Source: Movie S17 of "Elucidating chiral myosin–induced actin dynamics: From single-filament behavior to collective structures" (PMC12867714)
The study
The authors coat a glass chamber with the motor domain of Chara corallina myosin XI, a fast plant myosin, add purified chicken skeletal muscle actin filaments and ATP, and film how the filaments move singly and at high density. There are no cells.

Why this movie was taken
It tests two bundling factors together, 1.6 µM Arabidopsis villin 1 (a protein that bundles actin) and 0.5% methylcellulose (a crowding agent that causes depletion-driven bundling and raises viscosity). Actin (2.4 µM) was loaded and, under the "Hatori condition", unbound actin was not washed out; ATP solution with both factors was then added. Bright signal is fluorescent actin; in the dense assays a small labelled fraction is mixed with unlabelled filaments. The exact dye here is not stated. A title card comes first, then one panel showing four different fields of the same chamber in turn: 60–95, 565–603, 1,605–1,645 and 2,014–2,074 s after ATP addition. The printed clock is not stated to be time since ATP. Played at 5× speed. Scale bar 10 µm.

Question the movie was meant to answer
How are the actin filaments arranged, and how do they move, at each time when villin and methylcellulose are both present?

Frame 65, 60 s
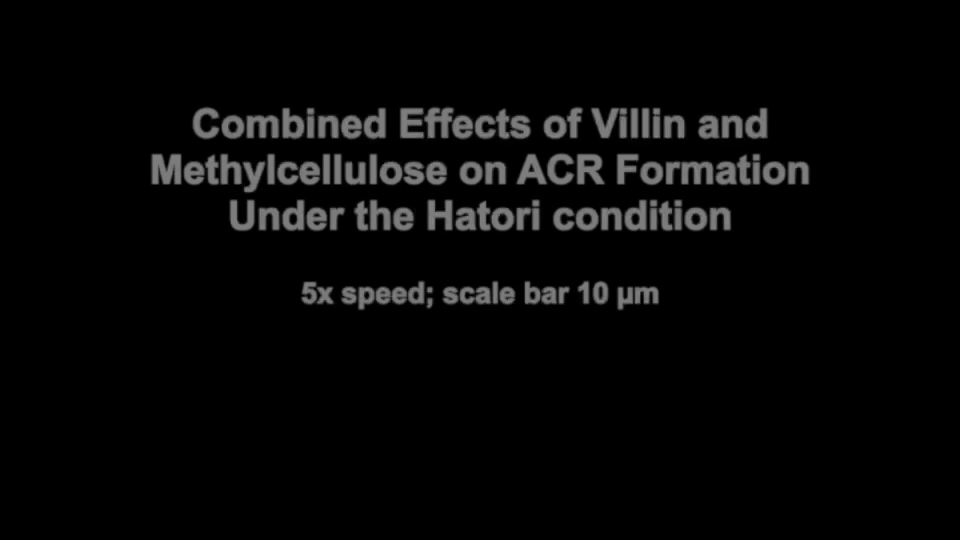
This is a cell-free system of surface-bound motors and loose filaments. Motor domains of Chara myosin XI, the plant myosin family that drives cytoplasmic streaming, coat the glass. Each motor binds actin, makes a power stroke and lets go when it takes up ATP. Because the motors are fixed, the filaments move instead, and since every motor reads actin's polarity, each filament should glide with its pointed end leading.

Unbound actin was left in the chamber, so filaments should be dense enough to collide, align and move collectively. Villin can bind neighbouring filaments together directly. Methylcellulose pushes them together by depletion, holds them near the motors and slows their sideways drift. The two could reinforce each other, giving thicker, longer-lived tracks that motors still propel, or they could lock together filaments of opposite polarity so that motor forces cancel and the network stalls. The card names the outcome being tested, "ACR formation", without spelling it out; it is probably a ring-like actin structure.

No actin is visible yet, because this frame is only the title card, so the state of the filaments is still unknown. The coming views are different fields, so no single structure can be followed throughout.

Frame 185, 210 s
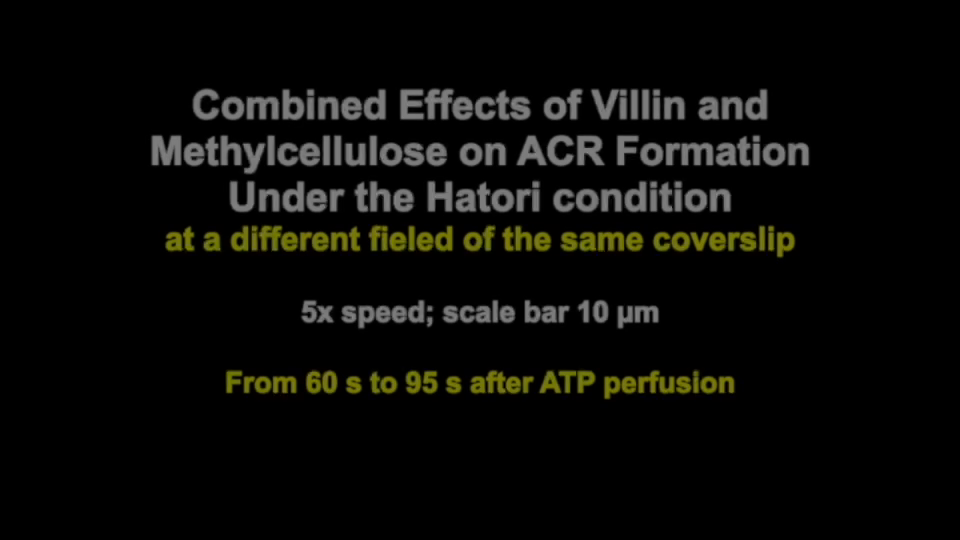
The actin has still not been shown, so nothing can yet be said about how the filaments are arranged or moving. Only title cards appear in this interval, and the time that passes on them is not time in the chamber.

The new card says that the first field was filmed 60 to 95 s after ATP perfusion, so the movie will miss the start of motion. Chara myosin XI is known from other work to move actin at tens of µm per second when unhindered. Even if villin and methylcellulose slow it several-fold, a filament could probably travel hundreds of µm and meet many neighbours within that first minute. Depletion and villin binding should also act within seconds to minutes. The first view will therefore probably show a population already partly sorted and bundled, unless cross-linking stalled it early.

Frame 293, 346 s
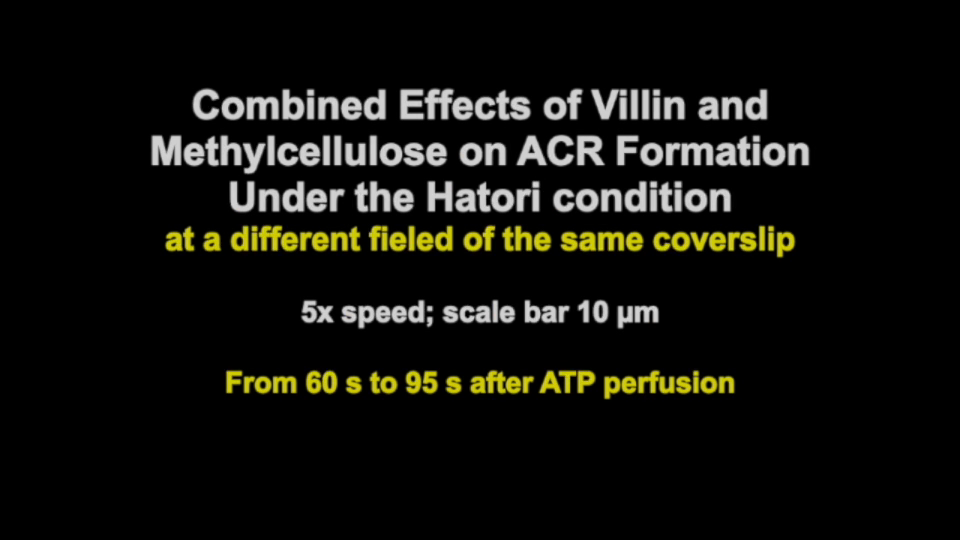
The actin is still out of view, because the same title card is held throughout and only begins to fade at the end. The predictions about early bundling therefore remain untested, and this interval says nothing about how the motors, villin and methylcellulose are acting on the filaments.

When the first field appears, motion will tell more than shape. If the bundles are mostly of one polarity, the labelled filaments within each should run the same way. Opposite streams side by side would mean that filaments of mixed polarity are still sliding past one another, so any villin links between them must be sparse or short-lived. Thick bundles that stay still would suggest that cross-links or opposed motor forces have stalled them, although inactive motors or ATP depletion could look the same.

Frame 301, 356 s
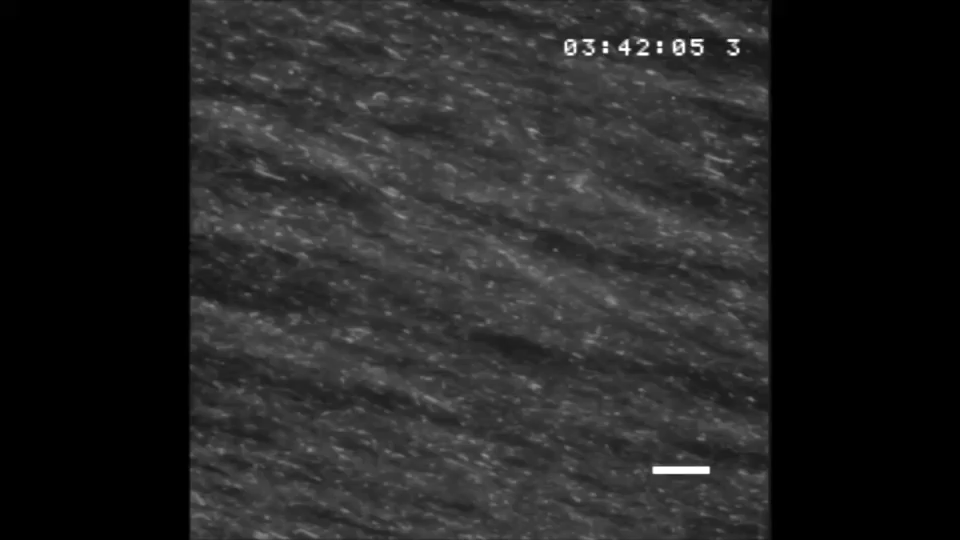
About a minute after ATP addition, the actin already shares a common axis. Across a field roughly 100 µm wide, most labelled filaments, a few µm long or shorter, lie nearly parallel, with only a few tilted or curled. Their density varies in broad, soft-edged lanes separated by actin-poor strips, so the filaments are aligned and beginning to concentrate, but few have condensed into sharp, thick bundles and no large ring is visible. This partly supports the earlier prediction of early sorting, while bundling looks looser than expected.

Probably, gliding filaments collide and turn into line, with methylcellulose keeping them at the motor surface and villin and depletion holding neighbours together. Flow during ATP perfusion could also have combed them into one direction, and a single field cannot separate these causes.

Alignment does not reveal polarity: parallel filaments may still point opposite ways. The printed clock has not advanced since the field appeared, so neither gliding nor stalling can be judged yet.

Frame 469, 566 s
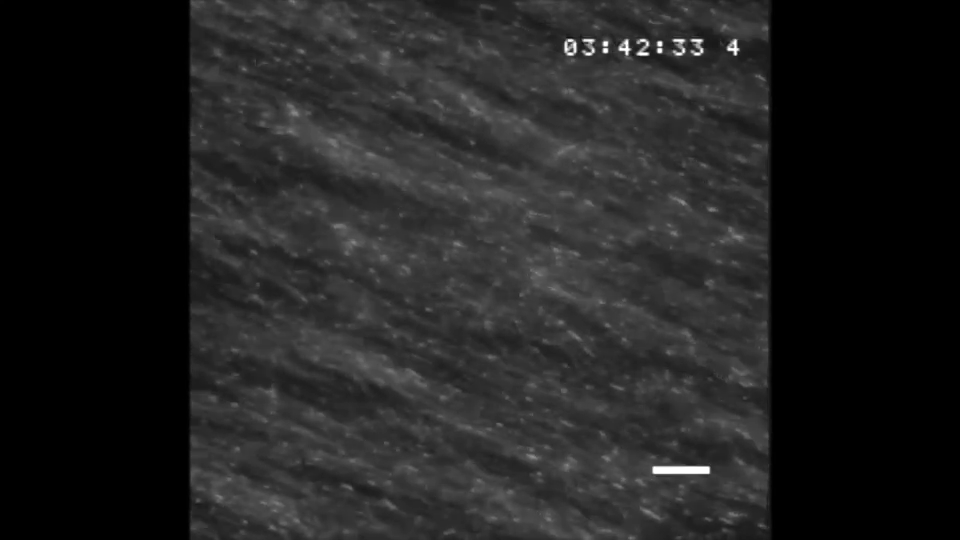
The motors are working: actin streams along the shared axis rather than being locked by villin, and the stream is strongly biased to one direction. Across the whole field, most labelled filaments that can be followed glide lengthwise the same way at a near-steady 3.1 µm/s. A minority, about 4% of those followed, run straight back along the same lanes at almost the same speed, about 3.0 µm/s, and a few others stay pinned.

The two directions moving at equal speed rule out flow or drift as the main cause, since either would speed one and slow the other. Alignment therefore does not require fully sorted polarity: the population is mostly of one polarity with opposite filaments still slipping through, so any villin links between opposed neighbours must be sparse or short-lived.

This is well below the speeds reported for Chara myosin XI, about 20 µm/s for the cloned motor in other work (PMC8872768). Methylcellulose drag and villin cross-links may both slow the filaments, but this movie lacks the comparison to separate them. The dense lanes shift and reshape without consolidating into sharp cables, and no ring appears, so bundling remains loose enough for gliding.

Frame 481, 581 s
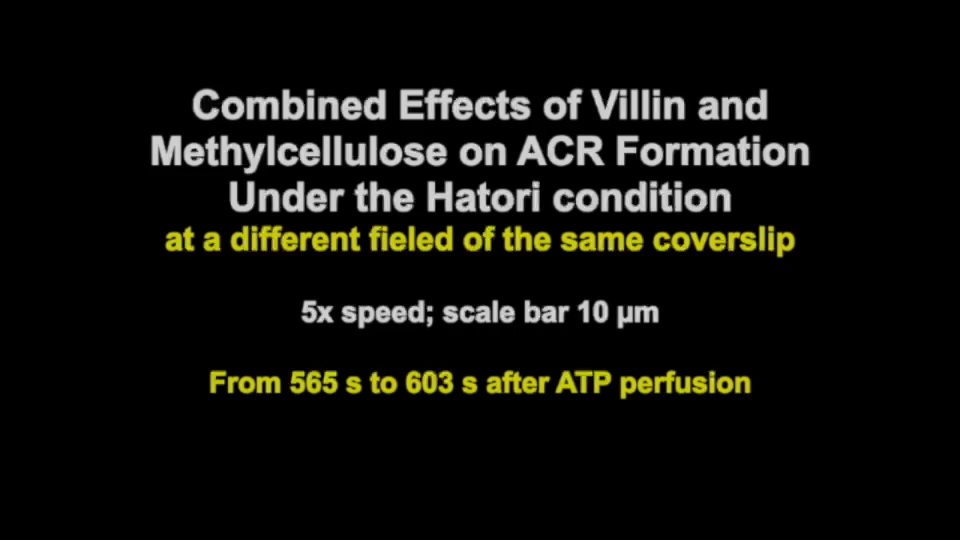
The last moments of the first field show the same biased stream: filaments in neighbouring lanes advance together by about 1.5 µm per half second, in the direction most of the field has followed throughout. Because the few opposing filaments seen earlier moved at an equal speed, this common advance reflects motor-driven gliding by filaments of mostly shared polarity, rather than residual flow or stage drift. Probably, filaments that collide tend to fall in with the majority, but sorting is incomplete.

The field ends with loose, mobile lanes and no ring. The next view is a different field, 565 to 603 s after ATP addition and so about eight minutes later. Thicker bundles there would suggest slow consolidation, but differences between fields could also contribute.

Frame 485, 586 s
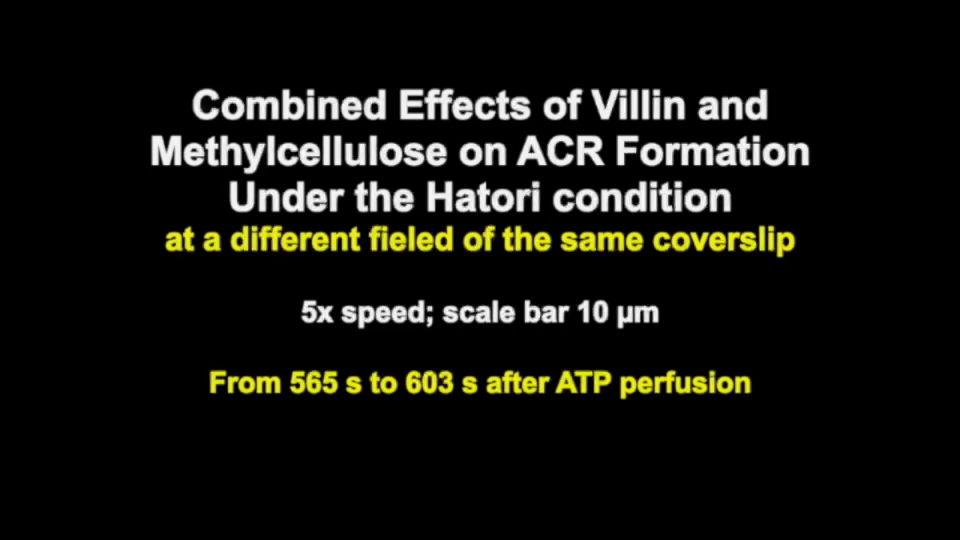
No actin is visible in this interval, only the card for the second field, so it adds no evidence about how the filaments are arranged or moving.

The card confirms that the next view is a different field on the same coverslip, leaving about 470 s of activity unseen. If filaments kept gliding near 3 µm/s, each could have covered about 1.4 mm, enough for very many collisions, so alignment and polarity sorting had ample time to spread if encounters drive them. Villin and depletion could also have zipped loose lanes into thicker bundles. In other work, Arabidopsis villin 1 bundles actin without calcium and does not sever it, so shorter filaments in the next field would more probably reflect breakage by motor forces than villin cutting. Slower motion there could mean more cross-linking, but also falling ATP or failing motors.

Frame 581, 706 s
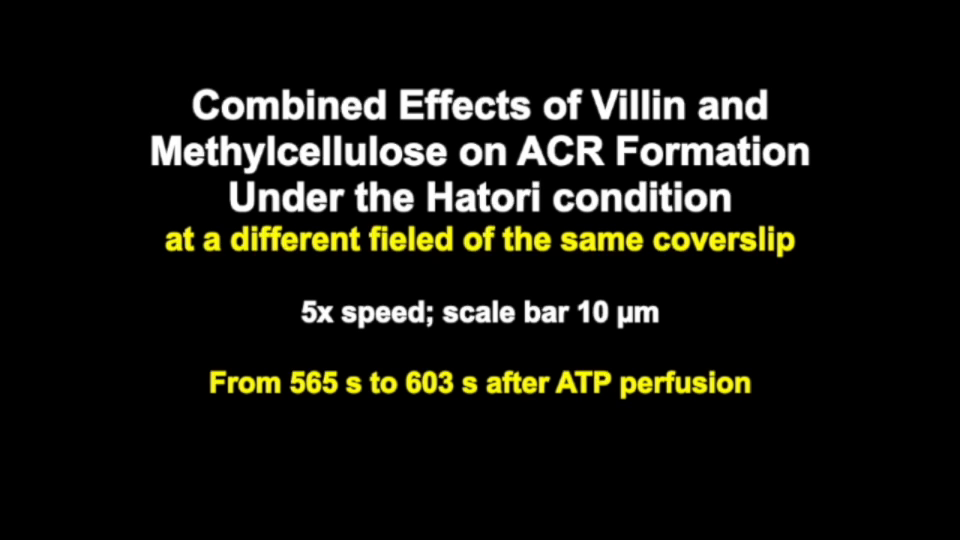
The actin stays out of view because the card for the second field is held throughout, so this interval adds no evidence about its arrangement or motion, and the expectation of thicker bundles by about 565 s remains untested.

One point will help in reading the next field. A ring would need more than alignment: a moving bundle must curve and then meet and join its own tail, or another bundle, with matching polarity. Villin and depletion could help by holding that junction closed, but they also probably stiffen a bundle, favouring straight tracks or wide loops over tight rings. Filaments circulating one way around a closed path would support a motor-driven ring of mostly uniform polarity. A curved bundle without circulation could be merely bent or stalled, and straight lanes like those of the first field would suggest that alignment alone had not led to closure there.

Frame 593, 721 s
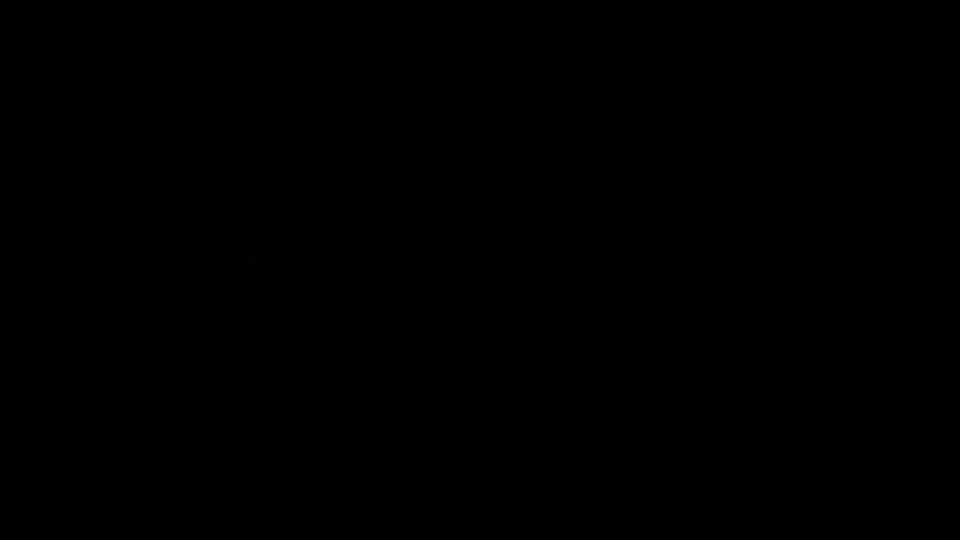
The actin is still unseen: the card fades to a blank screen before the second field appears. The darkness is an editing transition, not a loss of filaments from the motor surface, so the state of the network at about 565 s remains unknown.

One limit applies to the coming view. If, as in the other dense assays, only a small fraction of filaments is labelled, most of the actin that pushes, aligns and cross-links is invisible. A bundle may then appear as a file of separate labelled filaments rather than a solid cable, and gaps along it need not be breaks. Better evidence for bundling by villin and methylcellulose would be labelled filaments that keep to the same narrow path and hold their spacing as they move, with little actin between paths. Sliding past one another within a path would instead suggest weak or short-lived links.

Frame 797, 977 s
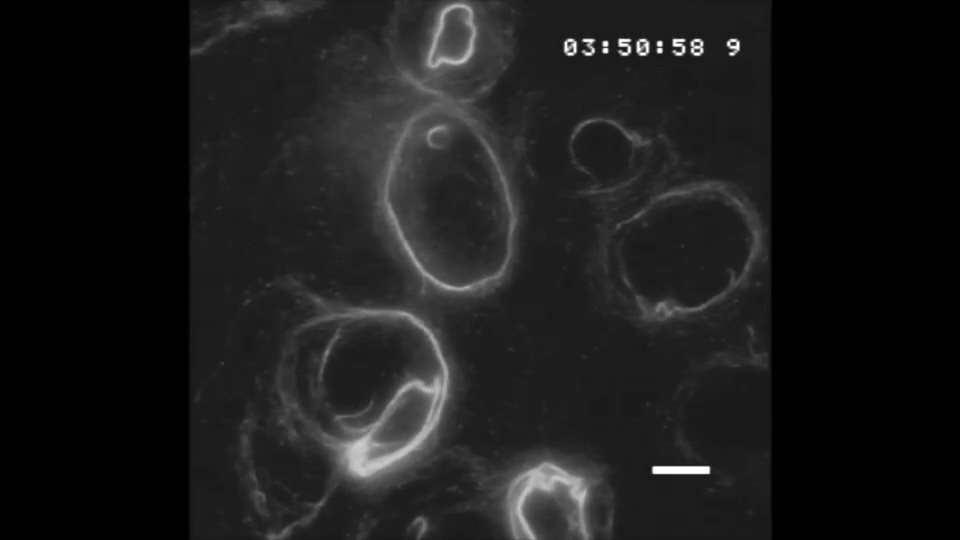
By about 565 s the aligned actin has reorganised into separate closed rings, and the motors are driving actin around them. The rings are roughly 10 to 30 µm across, with little actin left between them. Texture in the walls runs clockwise in all seven rings that can be judged, including partly visible ones at the edges. In six of them it moves at about 2.2 µm/s whether the ring is 10 or 30 µm across, as expected if motors set the linear speed; the narrowing ring above the central oval turns more slowly. No comparable opposite stream is seen, so each wall is probably mostly of one polarity. Seven rings turning the same way argue against chance bending and for a built-in turning bias, as in the same study's villin-free movies, where single filaments curve clockwise on this motor.

The rings are still being remodelled over 33 s. The central oval keeps its size while loose strands gather into a thin, sharp wall. The ring above it and the bright one at the lower edge both buckle into folds, probably because motors push the bundle along a resisting closed path. In the brightest large ring, outer strands come away and an inner strand bows inward. A small loop inside the right-hand ring tightens, uncoils and reaches the wall, while the small ring beside it closes more cleanly, then frays. Closure is therefore reversible.

Loops only a few µm wide weaken my guess that bundle stiffness would favour wide curves.

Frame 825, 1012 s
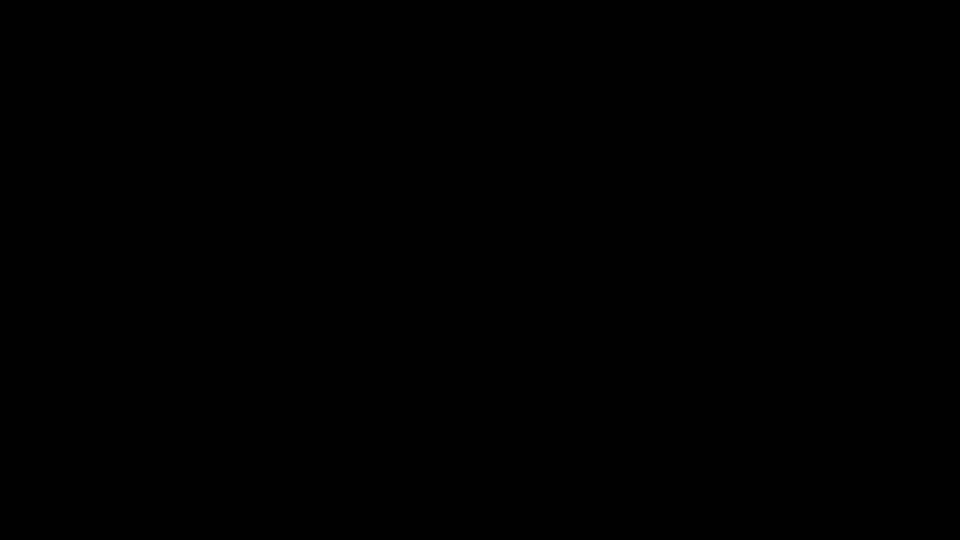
Motors keep driving actin clockwise around the rings while most ring outlines hold. Over about 4 s, the central oval and the folded loop in the lower ring barely change shape, although wall texture in the oval is carried along at about 2 µm/s and free strands inside shift by several µm. A steady outline therefore hides constant traffic, with filaments sliding along a path they collectively maintain. Near the oval's top, a small hook opens clockwise into an arc lying just inside the wall. At its lower end, a strand peels inward and curls into a loop a few µm wide. The inner strand of the lower ring slides toward the upper wall, where its end hooks.

This rules out widespread motor failure or ATP loss. Thick walls probably persist because cross-linking and depletion keep replacing their neighbours in line, while thin strands bend easily when their leading end is held or deflected. The uppermost inner loop buckles further into a hook, and the small ring beside the right-hand ring loses part of its wall, reinforcing that closure is reversible.

The blank frame is a cut to the next field, not actin loss.

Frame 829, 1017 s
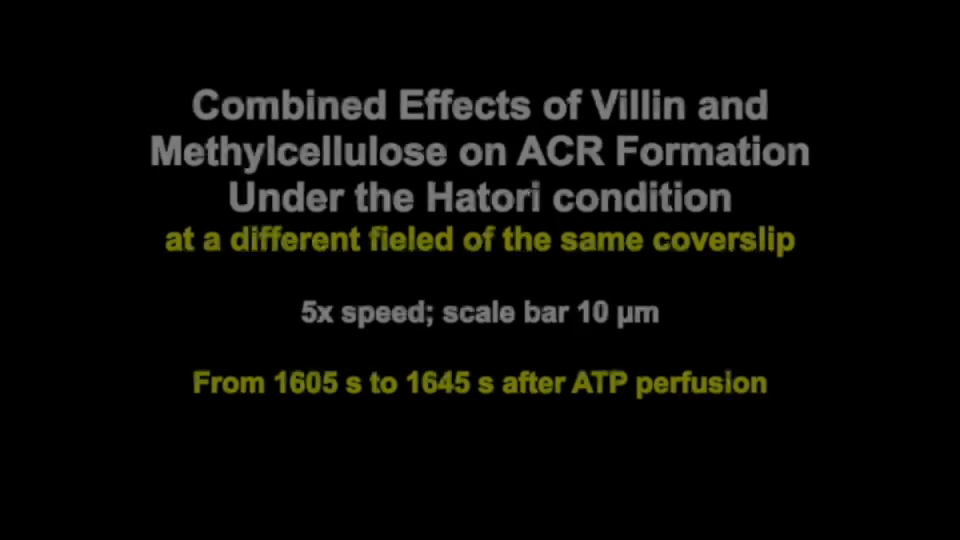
No actin is visible in this interval, so the card for the third field adds no evidence about how the rings behave. It does show that about 1,000 s of activity separates the second field from the next, which is again a different place on the same coverslip.

If actin kept circulating at the second field's 2.2 µm/s in rings 10 to 30 µm across, it could make roughly 20 to 70 laps in that gap. Rings that are still common at 1,605 s would therefore suggest that the population lasts under continued motor force, either because walls endure or because broken rings are replaced. Fewer, thicker rings would fit slow merging by villin and depletion, while a return to open bundles would mean that opening outpaces closure. By then, falling ATP could also freeze structures in place, so persistent shape without motion would not show active stability.

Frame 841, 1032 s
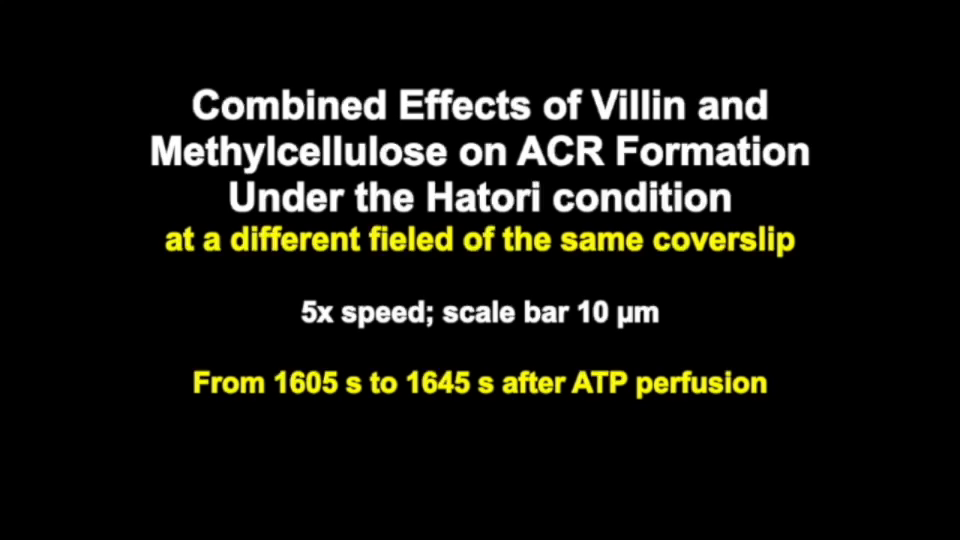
The actin is still out of view while the card for the third field is held, so this interval adds nothing about whether the rings lasted, thickened or reopened by 1,605 s.

The coming 40 s view should show whether circulation has persisted. At the second field's 2.2 µm/s, actin would travel about 90 µm, nearly one lap of a ring 30 µm across and almost three laps of one 10 µm across. If motors still drive walls of mostly uniform polarity, texture or kinks should run one way around each ring while the outline stays put, and a continued clockwise direction would support a built-in bias. If walls have come to hold filaments of mixed polarity, villin links would probably let opposing motor forces cancel, leaving them still or locally buckling. Uniformly bright walls could hide circulation, however, so lack of visible movement along them would not prove a stall.

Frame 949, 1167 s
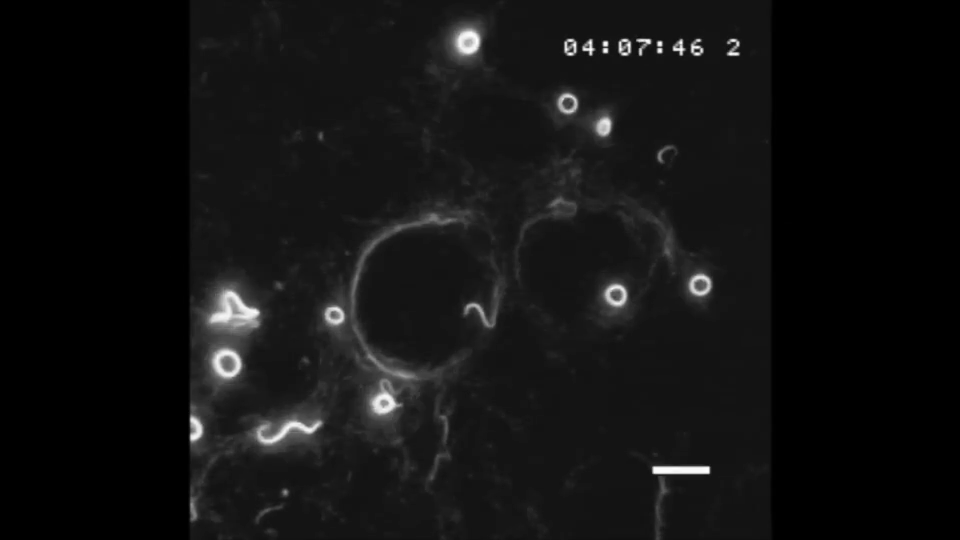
By about 1,605 s, closed rings are still common in this field, but much of the bright actin is now packed into compact rings only about 3 to 5 µm across. Among them lies one wide, dimmer ring about 26 µm across, thick on one side and frayed on the other, and beside it a similar loop with gaps in its wall. The two classes suggest two routes: broad streams that close loosely, and single bundles that curl onto themselves. The wavy and folded bundles and the small open arc nearby could be stages before closure, or rings that have opened.

Tight rings are probably held by overlapping turns, with villin and depletion binding actin to itself and repaying the cost of bending. This contradicts my guess that stiff bundles would favour wide loops. Crowding alone can coil bundles, so motors need not explain every ring. Circulation cannot be judged from a single view, and field differences could mimic a change over time.

